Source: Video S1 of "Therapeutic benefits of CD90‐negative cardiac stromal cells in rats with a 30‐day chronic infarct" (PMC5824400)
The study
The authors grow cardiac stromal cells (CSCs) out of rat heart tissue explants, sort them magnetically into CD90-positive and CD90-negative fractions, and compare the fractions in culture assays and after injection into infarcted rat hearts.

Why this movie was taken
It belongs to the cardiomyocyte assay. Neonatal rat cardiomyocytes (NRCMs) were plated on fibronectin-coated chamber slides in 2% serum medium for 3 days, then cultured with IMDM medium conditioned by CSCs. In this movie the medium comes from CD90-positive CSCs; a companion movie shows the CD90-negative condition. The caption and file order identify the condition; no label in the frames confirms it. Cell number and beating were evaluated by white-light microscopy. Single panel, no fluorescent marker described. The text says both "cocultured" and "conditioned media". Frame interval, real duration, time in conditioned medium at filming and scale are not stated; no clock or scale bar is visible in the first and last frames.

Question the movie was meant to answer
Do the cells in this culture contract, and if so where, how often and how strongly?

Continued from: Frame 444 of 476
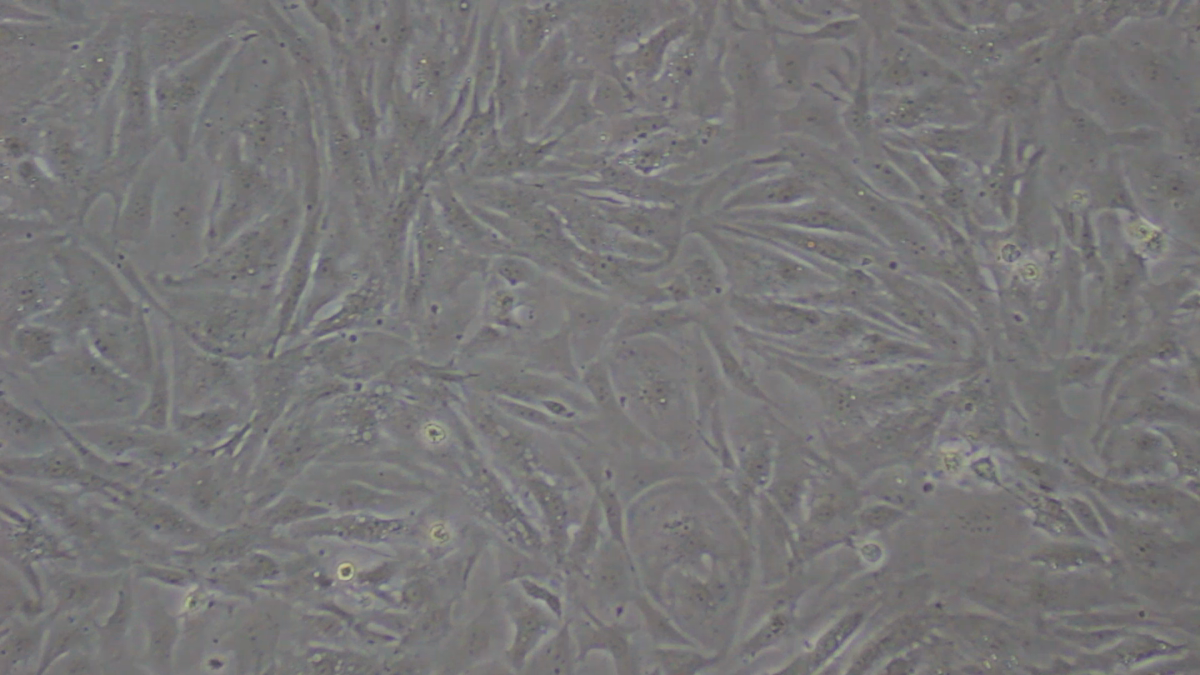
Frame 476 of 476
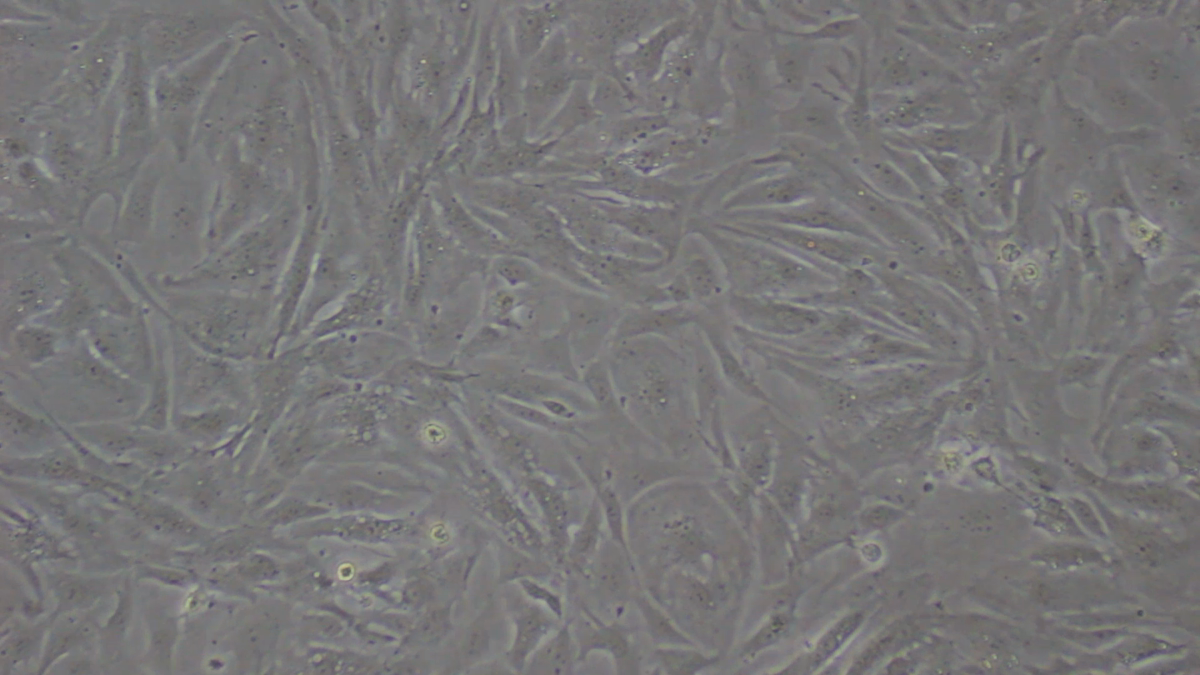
The sheet ends the movie in diastole: from frame 444 to frame 476 no cell group shortens and relaxes. The fanned spindle cells, the refractile cluster, the rounded cell and the granules of the thinly spread cell keep their spacing, so the layer is still attached and intact.

The movie's question now has an answer. The culture contracts once, across much of the layer and nearly in unison, with the peak at about frames 9 to 12, and then stays silent for more than 450 frames, about 15 seconds if playback is near real time. One beat gives no rate, only a pause at least that long. The beat shows coupled, working myocytes, so the silence probably reflects too few spontaneous triggers rather than a lost ability to contract. Pacing would test that directly: if each pulse moves the sheet as the first beat did, the machinery is sound. Calcium or voltage imaging would show whether subthreshold or uncoupled activity continues. Linking the silence to CD90-positive medium would need repeated fields beside CD90-negative and unconditioned cultures.

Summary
Neonatal cardiomyocytes beat when spontaneous depolarisation lets calcium in, more calcium leaves the sarcoplasmic reticulum, and the sarcomeres shorten until it is pumped away. Gap junctions can spread the excitation, and fibroblasts move only if tugged. This sheet of flat and spindle-shaped cells beats once. It rests through frame 5, starts to shorten at frame 6, peaks at frames 9 to 12 and is mostly relaxed by frame 20. Much of the layer takes part nearly in unison, in many local directions, so the myocytes are probably coupled. The movement is small, roughly one-hundredth of a spindle cell's length. No second layer-wide beat follows in any later frame. Through that pause the cells lengthen very slowly along the directions of the beat, ending slightly longer than before it, while adhesion and layout are kept. The movie lasts about 16 seconds if playback is near real time at 30 frames per second. No clock confirms this, but a beat about 8.5 frames wide at half height, close to 0.3 seconds, is plausible for a neonatal twitch.

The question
The movie answers it. The cells contract, over much of the sheet, but only once in 476 frames, so no rate can be given beyond a pause of more than 450 frames. Repeats at even a few percent of that beat's strength would have been noticed if shared across the layer. Weak twitches in one or a few cells could still be missed. The companion movie, captioned as CD90-negative medium, beats regularly about every 32 frames, near 56 beats per minute at the same assumed frame rate. Its cells move by a similar amount per beat, if the magnification is the same. In these two fields the contrast is therefore in how often the sheet beats, not clearly in how strongly. One field per condition, known only from caption and file order, cannot show that the medium causes it. Unconditioned cultures and repeats are needed.

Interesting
First, a working sheet falls silent after one beat. A rarely firing pacemaker site, suppression after earlier unseen beating, or an early beat provoked by a disturbance could explain it. I am confident of the beat and the pause, not of the cause. Pacing with calcium or voltage imaging and longer recordings would separate these. Pauses over three seconds occur in a minority of other neonatal rat monolayers (PMC4452796).

Second, spindle cells fan out from shared foci throughout, and tips in one fan are drawn back toward it during the beat. Myocytes could be shortening there, or fibroblasts could be tugged by them, while steady traction or earlier alignment keeps the layout between beats. Troponin and alpha-smooth muscle actin staining with traction microscopy and blebbistatin would test this.

Third, a very large, rounded, thinly spread cell with granules in two central patches hardly moves during the beat, so it is probably not contracting. It could be a binucleate or senescent fibroblast, or two overlapping cells. Confidence is low, because nuclei are not resolved. DNA and membrane staining with troponin, vimentin and senescence markers would distinguish these.

Fourth, several elongated cells are packed with refractile granules, unlike smoother neighbours. These could be lipid droplets, vacuoles or lysosomes. I am fairly sure of the difference, but unsure of its meaning. Lipid and lysosome dyes with a myocyte marker, compared across media, would test it.

